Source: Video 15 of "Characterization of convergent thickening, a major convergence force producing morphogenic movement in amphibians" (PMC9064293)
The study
The authors use tissue explants, surface tension measurements and force tests to study convergent thickening, a tissue movement of the involuting marginal zone (IMZ, the ring of tissue around the vegetal endoderm) in Xenopus laevis gastrulae.

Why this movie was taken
It is an example of a long compression test in a parallel plate device (MicroSquisher). The explant is a 'wonton': deep dorsal IMZ tissue (mesoderm) wrapped in an excess of superficial epithelium. Explants for these tests were made before gastrulation (stage 8.5-9) so that testing could begin by stage 9-9.5. The view is from the side, with no fluorescent marker; the explant is the dark body under the horizontal plate. A 0.3 µN compression was applied over 50 s, then the plate was left in place to respond passively for about 3 h. Frame intervals vary: 1 s for the first 30 frames, 100 s for the next 110, then 1 s for the last 140. In the last frame supplied the plate is clear of the explant. Scale bar 250 µm.

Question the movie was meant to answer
How do the explant's shape and the plate's position behave over time under a light load, and does any force on the plate change?

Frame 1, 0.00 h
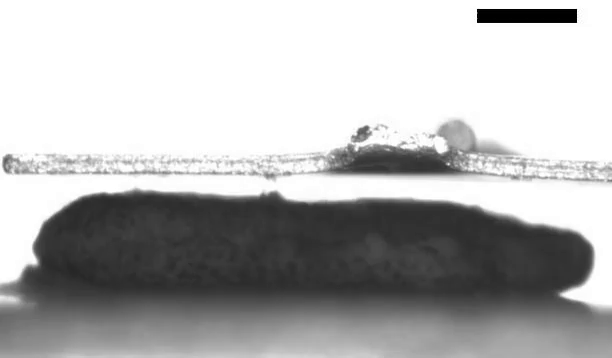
The explant is a block of deep dorsal IMZ mesoderm wrapped in excess superficial epithelium. Its deep cells adhere to one another through cadherins and pull with cortical actomyosin. Cell aggregates like this behave somewhat like viscous liquids: differential adhesion and cortical tension give the tissue an effective surface tension, which tends to round it up. In the embryo, convergent thickening is thought to use this property, with IMZ tissue reducing its contact with neighbouring tissues so that the ring shortens circumferentially and thickens radially. Later, mediolateral intercalation takes over as convergent extension. The excess epithelium probably keeps the covering sheet slack, so that the deep tissue, rather than a taut skin, sets the shape.

The test asks whether this tissue, under a light load, flattens passively or actively rounds and thickens against the plate.

At present the explant is unloaded, with a clear gap of roughly 55 µm between it and the plate. It is a long, low slab, about 1.4 mm by 250 µm, with an uneven upper surface and one tapered end. Such a flat shape is far from a surface-minimising one, so it leaves much room for rounding. Its pigment and yolk make it opaque, so individual cell behaviours cannot be seen, only the outline.

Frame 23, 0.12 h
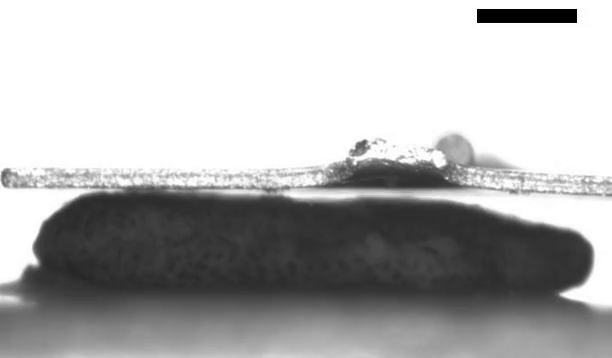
The explant has not yet responded. It is only now meeting the plate, which has come down about 35 µm and appears to be just touching, or nearly touching, the highest part of the epithelial surface: the crest of the thicker end and the small bump beside it. A gap remains over the middle and the tapered end, so any load is carried by a few high points rather than spread across the tissue.

The explant's length, thickness and end curvature are unchanged, with no visible flattening or bulging. Deep cells would have to rearrange or remodel their cortex to change the outline, which in embryonic tissues generally takes minutes or more. The steady descent fits the 50 s loading ramp, filmed at 1 s intervals, so this stretch probably lasted seconds, not the 7 min its label implies. The lack of shape change therefore says little yet about the tissue's stiffness or its capacity to round up.

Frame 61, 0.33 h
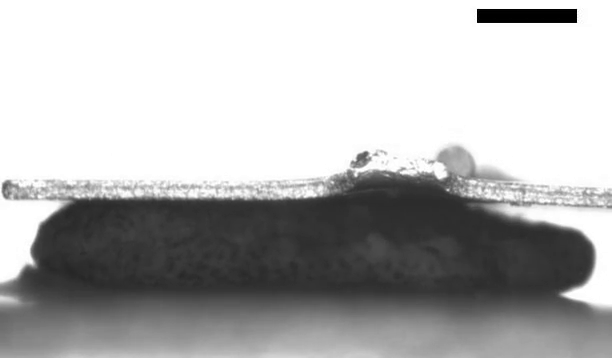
The explant is now under load, and its deep cells are probably deforming elastically rather than changing neighbours. The plate comes down about 30 µm in all, and once it meets the crest the tissue there is pressed down by roughly 15-20 µm, about 7% of its thickness. Contact spreads from the thick end across the middle as the surface flattens, while the tapered end stays free. Both ends move outward by only a few micrometres, as expected if a nearly incompressible tissue is displaced sideways; slack epithelium and compressed intercellular gaps may absorb some of the change.

Descent is quicker early and slows as contact spreads, so tissue resistance is probably rising to balance the light load. If this is still mostly the 1 s series, it lasted about 20 s, too short for much cell rearrangement. The dark mound at the plate was there before contact, so it is not tissue bulging upward. Active rounding is not yet evident.

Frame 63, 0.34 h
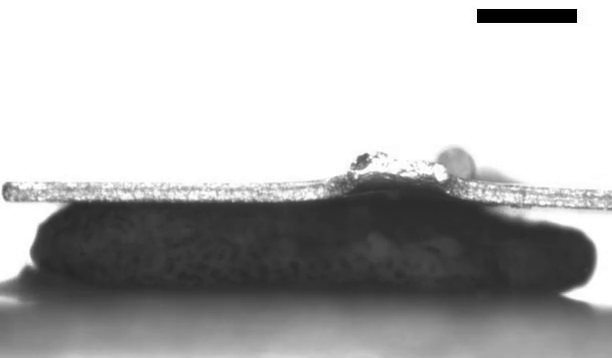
The explant yields a little more to the load. The plate sinks about 5 µm in a single frame interval, so the loaded part of the tissue loses a further 2% of its thickness. The tapered end moves outward by about 3 µm and the thick end by about 1 µm, which fits tissue volume being displaced sideways. The tapered end is still free of the plate, so the thicker end and middle carry the load.

The deep cells are probably stretching sideways within their existing contacts, their cortex and adhesions resisting until they balance the plate. Filming switches here from 1 s to 100 s intervals, so this step is much slower than the descent before it. It probably combines the last part of the 50 s loading ramp with some creep, through slower cytoskeletal remodelling, once the plate has stopped being driven. A single step cannot separate the two, or show whether the tissue has reached balance. The explant still shows no rounding or upward push.

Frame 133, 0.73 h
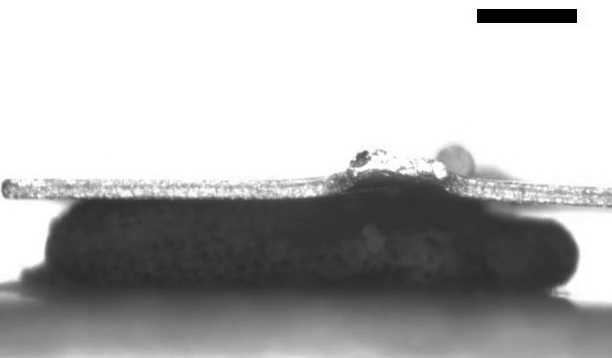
The explant now starts to shorten under the load, the first sign of active rounding, but it does not yet thicken beneath the plate. Both ends draw inward by roughly 35-45 µm, so its length falls about 6%, and the tapered end becomes blunter while staying free of the plate. The plate first sinks a further 1-2 µm, then ends about 7 µm higher than it began. The floor under the explant rises by a similar 7 µm in view, probably drift, so the thickness between floor and plate dips by about 4 µm and then only returns to its starting value.

The retraction is steady. At 100 s intervals it took nearly an hour rather than the 23 min labelled, long enough for cell rearrangement. Deep cells are probably exchanging neighbours and maximizing mutual contact under high tissue surface tension, as proposed for convergent thickening (PMC5896886). Elastic recovery alone is unlikely, because the ends retract far more than the few micrometres they were pushed out. Contraction of the epithelium could contribute. The side profile shrinks by about 4%, so some tissue has probably moved into the unseen width, or the tissue has compacted. The plate's rise is no evidence yet of a stronger upward push.

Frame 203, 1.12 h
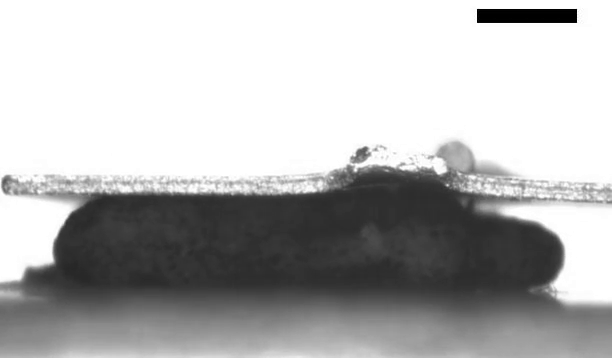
The explant keeps rounding against the load, and thickening under the plate now joins the shortening. Its ends draw in by about 20 µm at the thick end and 35 µm at the tapered end, cutting its length by about 4%. The plate rises roughly 10 µm, of which about 2 µm matches further apparent floor drift, so thickness under the plate grows by about 8 µm, or 3%. Some tissue volume is therefore moving from length into height, though width is unseen.

The thick end peels away from the plate at its upper corner and becomes more semicircular, so surface tension appears to be shrinking exposed and contact area together. At the other end of the contact, the tissue draws down from the plate and leaves a short strand bridging the two, so the surface cells probably adhere to the plate there. The tapered end passes through an angular shape before smoothing, probably as cells rearrange locally or slack epithelium folds and is resorbed. At 100 s per frame, this took nearly an hour, slow enough for neighbour exchange among deep cells. Shortening is slightly slower than before, yet the tissue now lifts the plate relative to its floor, which implies a modestly larger upward push if the plate's support is fixed. Epithelial contraction remains an alternative.

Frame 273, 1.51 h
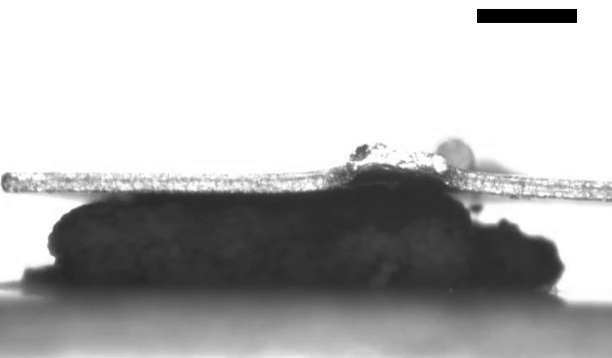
The explant stops shortening and changes how it deforms. Early on, the tapered end still draws in by about 9 µm and the thick end barely moves; later the outermost point of each end edges outward, leaving the explant roughly 10 µm longer overall. This is not a general lengthening. At the tapered end only the lowest third creeps out, by about 10 µm, while everything above it retreats and the upper surface sinks by 30-40 µm, so that end slumps into a lumpy, pointed toe. The thick end bulges outward by 10-20 µm in its upper half, and its outline roughens too.

The tissue still holds up the plate, which rises another 5 µm, about 4 µm of it relative to the floor, but through a smaller contact: the thick end's shoulder pulls away further. The strand bridging the tapered side to the plate rounds up, parts from the tissue and stays at the plate, probably shed cells.

About 3 h have passed since loading, so from a start at stage 9-9.5 the tissue should be near stage 10.25-10.5. Dorsal mesoderm begins mediolateral intercalation only at stage 10.5 (PMC5896886), so early convergent extension is possible, but the slumping profile fits it poorly. Folding or retraction of the epithelium, or weakening cell cohesion, could make the ends lumpy and let them sag; the silhouette cannot distinguish these.

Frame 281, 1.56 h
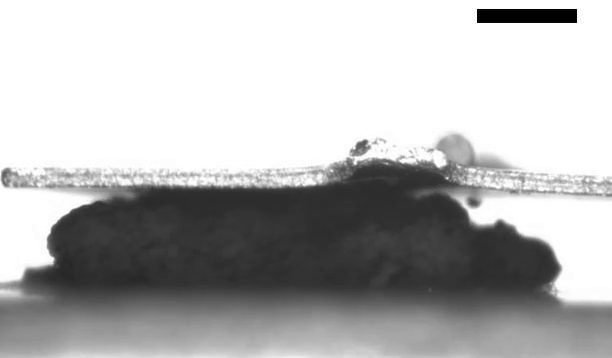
The explant is probably now being unloaded, so this is its passive response to a retreating plate rather than a new push. It is nearly static at first, then within one frame interval the plate rises by about 12 µm, more than over the whole previous stretch. At the same step, a gap opens beneath the plate over the shoulder next to the tapered end. Tissue pushing upward would have kept or widened that contact. The timing also fits the end of the 100 s series.

The middle of the explant stays in contact and follows the plate. Stored elastic strain in the deep cells' cortex and contacts could make it spring up, or its surface may adhere and be drawn up. The tapered end draws in by about 5-7 µm while the thick end hardly moves, consistent with a small recoil. The shoulder keeps its rounded form, so that part of the shape looks like lasting rearrangement. The cluster of probable shed cells lifts with the plate, suggesting it is stuck there.

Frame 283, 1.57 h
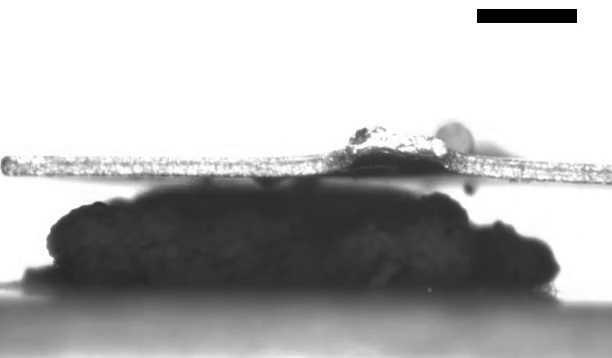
The explant is now almost free of load, and most of its upper surface lets go of the plate. The plate lifts another 30 µm or so in one 1 s interval, while the tissue stays close to the height it had when it followed the plate a moment before. A gap opens from the middle to the shoulder, leaving a broad, gently domed top. The tapered end draws in by only about 4 µm and the thick end is still.

The middle does not drop back as contact is lost, so it was probably not just hanging from the plate: elastic strain in the deep cells' cortex and contacts is likely to have sprung it up when the load came off. The shoulders and ends, by contrast, hold their shape, as expected where settled cell contacts and cortical tension set it.

A few dark nubs remain at the plate over the middle, at least one bridging to the tissue. They are probably adhering cells or epithelium being stretched, or shed cells stuck to the plate. While they last, adhesion could still be holding part of the surface up. The mound lifts with the plate, confirming it is not part of the explant.

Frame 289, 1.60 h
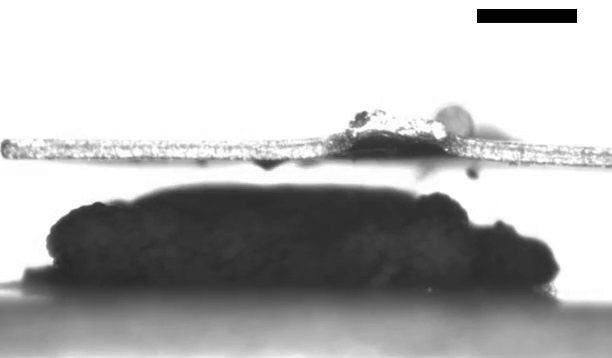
The explant is now free of the plate, and its middle stays about 15 µm, or 5%, taller than it was under load. The plate rises about 40 µm, decelerating, and leaves a clear gap of roughly 60 µm. Over this stretch the top of the explant and both its ends stay put to within a few micrometres.

The last link over the middle narrows to a fine point that just touches the tissue, then parts. The nub stays on the plate, and the tissue shows no obvious upward tug and does not fall back. A surface held up only by adhesion should have dropped when its links broke, so fast elastic springing, probably by the deep cells' cortex and contacts, is the likelier reason the middle followed the plate. Weak adhesion, by shed cells or sticky epithelium, was present as well.

The unloaded middle remains broad and nearly flat, an imprint of the plate between rounded shoulders. At 1 s intervals, only a few seconds have passed since unloading began. That is enough for an elastic spring-back but too short for deep cells to exchange neighbours and let surface tension round the top.

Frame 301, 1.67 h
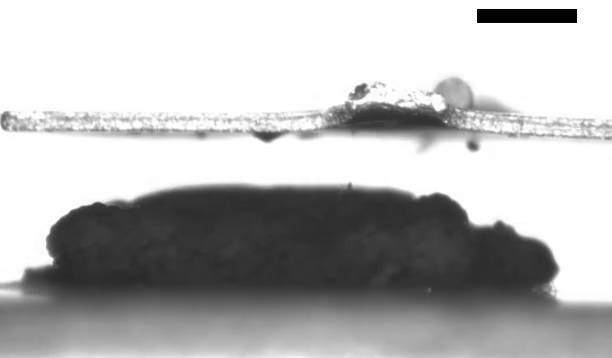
The unloaded explant very nearly holds its shape. The flattened top settles by only about 3 µm, roughly 1% of its height, and neither end moves by more than 2 µm. The plate climbs steadily by about 70 µm, widening the gap to roughly 140 µm. The slight sinking probably shows the last of a weak adhesive pull being released, and its small size confirms that most of the height gained at unloading was elastic. At 1 s intervals this is only 6 s of extra recovery, too short to show whether surface tension will round the flattened top.

The one local change is a tiny projection, around 10 µm tall, that emerges from the flattened top near the rounded shoulder as the plate withdraws, then stays upright. It may be a cell fragment or epithelial strand drawn up by a thin, invisible adhesive thread, or a loose fleck of debris. It does not lie beneath the larger nub that parted earlier, and the surrounding surface is not lifted into a cone, so any remaining pull on the explant is very weak.

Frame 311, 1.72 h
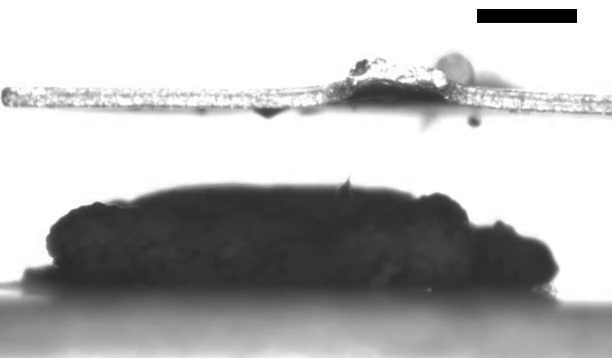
The explant as a whole still holds its shape, but one spot on its surface is probably still being pulled. The small projection on the flattened top grows steadily from about 12 to 20 µm tall and becomes a pointed spike with a wider base, while the plate climbs another 60 µm or so. Loose debris would not be expected to lengthen this way. The surface cells are therefore probably tethered to the plate by a thread too fine to see, perhaps mucus, matrix or a drawn-out membrane strand. The last note's view that the surface was not lifted into a cone no longer holds at this small scale.

The spike gains far less height than the plate does, so any thread must mostly stretch or slip while cell cortex and adhesion resist it. The ends, shoulders and flat top do not move, so the pull is trivial for the tissue. If this is about 5 s of filming, it remains too short to test slow rounding by surface tension.

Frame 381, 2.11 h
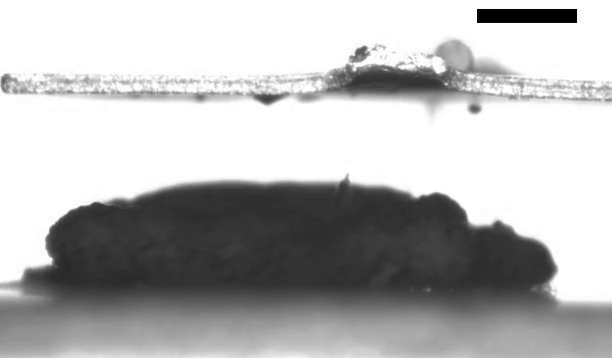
The explant has begun a second, slow rebound where it was flattened. The top of the middle creeps up about 6-7 µm, roughly 2% of its height, while the shoulders stay put and the ends move by less than 4 µm. Most of this comes after the plate has lifted another 35 µm or so and stopped, so the plate is not simply dragging the surface up. At 1 s intervals, about 35 s have passed. That fits delayed viscoelastic recovery, probably as deep cells regain shape against cytoplasmic and cortical resistance, better than large-scale neighbour exchange. In other work, Xenopus gastrula tissue under suction likewise follows a viscoelastic creep law, deforming for minutes after a load changes (PMC3011006). The flattened middle had therefore stored slowly recoverable strain as well as the part that sprang back at once.

The surface spike rises about 10 µm with the plate, then its tip stops when the plate does, supporting a tether. It does not retract afterwards, so either a thread still holds it or the drawn-out material has deformed lastingly. A faint strand on the plate, first leaning toward the spike, swings to hang vertically, perhaps because their link has slackened or parted.

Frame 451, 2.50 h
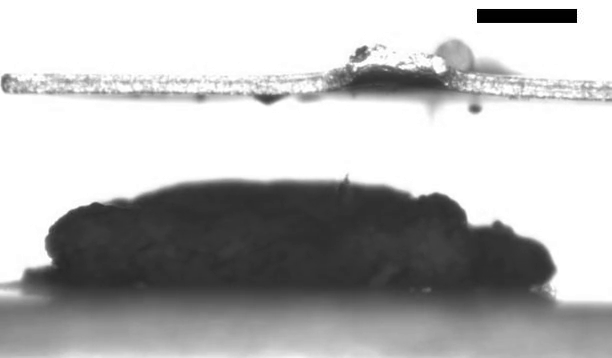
The explant keeps rebounding slowly where it was flattened. The top of the middle rises by roughly another 4-5 µm, while the plate stays still and well clear of it. The rise is gradual and somewhat smaller than in the last interval, as expected when stored strain relaxes against viscous resistance in cell cortex and contacts. With no plate movement to draw it up, this strengthens the reading of delayed viscoelastic recovery. At 1 s intervals this adds only about 35 s, so deep cells are probably regaining shape within existing contacts. Active cortical tension could contribute, but the outline cannot separate it.

The thick end and shoulders hold still, and the tapered end draws in by at most 2-3 µm, so rounding has not resumed on the scale seen under load.

The surface spike's tip stays level or sinks slightly as tissue rises around its base, so less of it protrudes. Any remaining tether is therefore probably slack, and the drawn-out material may be starting to relax back.

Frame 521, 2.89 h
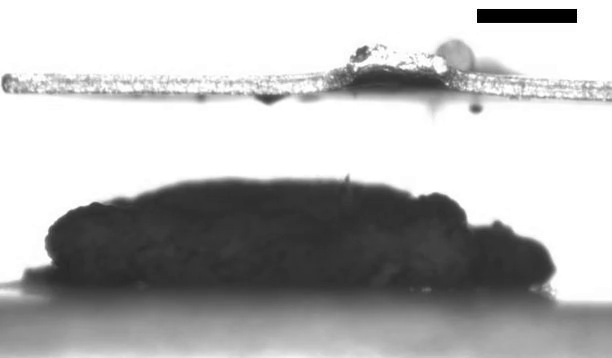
The explant is still rebounding where the plate flattened it, but the recovery is slowing. The top of the middle creeps up about 3 µm, against roughly 6-7 and then 4 µm over the two earlier stretches of similar length, while both ends and the shoulders hold still to within 2 µm. This decay is what delayed viscoelastic recovery predicts: strain stored in the deep cells' cortex and contacts is used up against viscous resistance. Sustained active rounding should slow less quickly and draw the ends in further.

About two minutes have passed since unloading. The slow rebound totals roughly 15 µm, similar to the part that sprang back within seconds. The broad flattened top remains, so much of the shape is probably held by rearranged cells. Smoothing it by surface tension would need much longer.

The surface spike persists without further stretching, its tip level as tissue rises around its base, so any remaining tether is probably slack.

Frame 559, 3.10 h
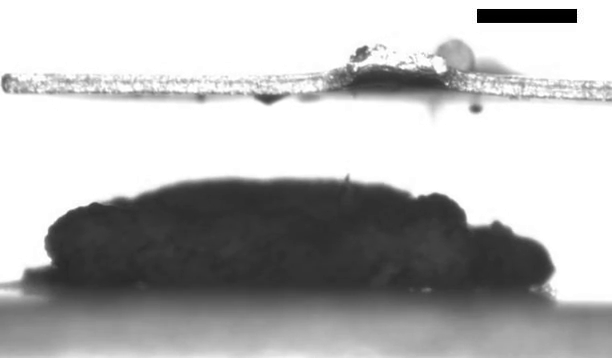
The explant is still rebounding, though the change is now barely visible. The top of the middle rises by just over 1 µm in about 20 s, some 0.07 µm/s, hardly slower than in the last stretch, while the thick end, shoulders and spike tip stay put and the tapered end draws in by 1-2 µm. Recovery is therefore slow but not spent when the record ends.

The explant ends about 9% shorter than it began, and that shortening was gained while loaded and kept after the plate left. Its middle ends about 30 µm, or 11%, taller than at the start, but the ends are 25-60 µm lower, so tissue has gathered toward the middle. Under load the middle had only regained its starting thickness, so nearly all of its net gain appeared once the plate lifted. This rise is larger than the dent the plate made, so deep cells probably rearranged under tissue surface tension while the plate held the resulting thickening back as stored strain. The flattened top and lumpy, tapered end show that rounding was incomplete. Contraction of the epithelium and changes in width remain untested by this side view.

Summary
The explant is deep dorsal mesoderm in slack epithelium. Cell adhesion and cortical tension probably give it a surface tension that favours rounding. Labels mislead: 0.33-1.56 h is about 3 h of filming, with only seconds to minutes before and after.

The plate met the crest (0.12 h) and pressed it down 15-20 µm by 0.33 h, with little spreading. Over the next two hours of filming (to 1.12 h), the explant drew in its ends by about 10% in total, probably through neighbour exchange among deep cells. It shortened first, without thickening under the plate (to 0.73 h), then also thickened by about 8 µm (to 1.12 h). In the last hour (to 1.51 h) shortening stopped, the ends slumped and grew lumpy, and thickness under the plate rose only about 4 µm more.

At unloading (1.56-1.60 h) the length held and the middle sprang up about 15 µm within seconds. It then crept up about 15 µm more over two minutes, still rising slowly at 3.10 h. The shortening was gained under load, but nearly all of the middle's net rise over its starting height, about 30 µm or 11%, came during or after unloading.

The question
The movie answers this partly. Shape is clear: under a light load the explant flattens slightly, then shortens instead of spreading (0.33, 0.73 and 1.12 h). The plate sinks at loading, creeps down slightly, then rises about 24 µm in view by 1.51 h. The floor also rises about 11 µm in view, probably drift, so only some 13-15 µm of this is thickening, which just restores the starting thickness. If the plate's support was fixed, that rise means the upward force grew modestly, mostly after 0.73 h. Without a force trace or the beam's stiffness, its size is unknown, and swelling or epithelial contraction could contribute. Rises from 1.56 h on are withdrawal; the spring-back shows that the tissue was still pressing on the plate. The explant keeps its shortened length once free (1.72-3.10 h), which supports lasting rearrangement. Width is unseen and this movie has no control, but in another movie of the study an unloaded dorsal wonton grew about a third taller and clearly shorter in 2 h, while an animal cap wonton barely changed. So the shortening is probably this tissue's own rounding, slowed by the plate.

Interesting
1. Shortening ends after about 2 h under load (1.12-1.51 h). A switch to convergent extension is possible, since mediolateral intercalation begins at stage 10.5 (PMC5896886), but confidence is low: at the tapered end only the lowest part moves outward, by about 10 µm, while the rest retreats. Image labelled deep cells for mediolateral intercalation, or test ventral explants, which extend little.

2. The ends turn lumpy, their upper surfaces sink well below the starting outline, and probable shed cells stay at the plate (1.51-1.57 h). Deep cells may be losing cohesion, or epithelium may be folding or retracting and exposing them. The change is certain, the cause is not. Label epithelium and membranes, stain for dying cells, and compare unloaded explants.

3. The middle rises about 30 µm on unloading, half within seconds and half over two minutes (1.56-3.10 h), roughly twice the average dent the plate made there. The plate probably held back active thickening, which the tissue stored as strain for hours. The tapered end draws in by about 10 µm meanwhile. Confidence is moderate, because brief adhesion confounded the first seconds. Use a non-stick plate, vary load duration, and inhibit myosin just before unloading.

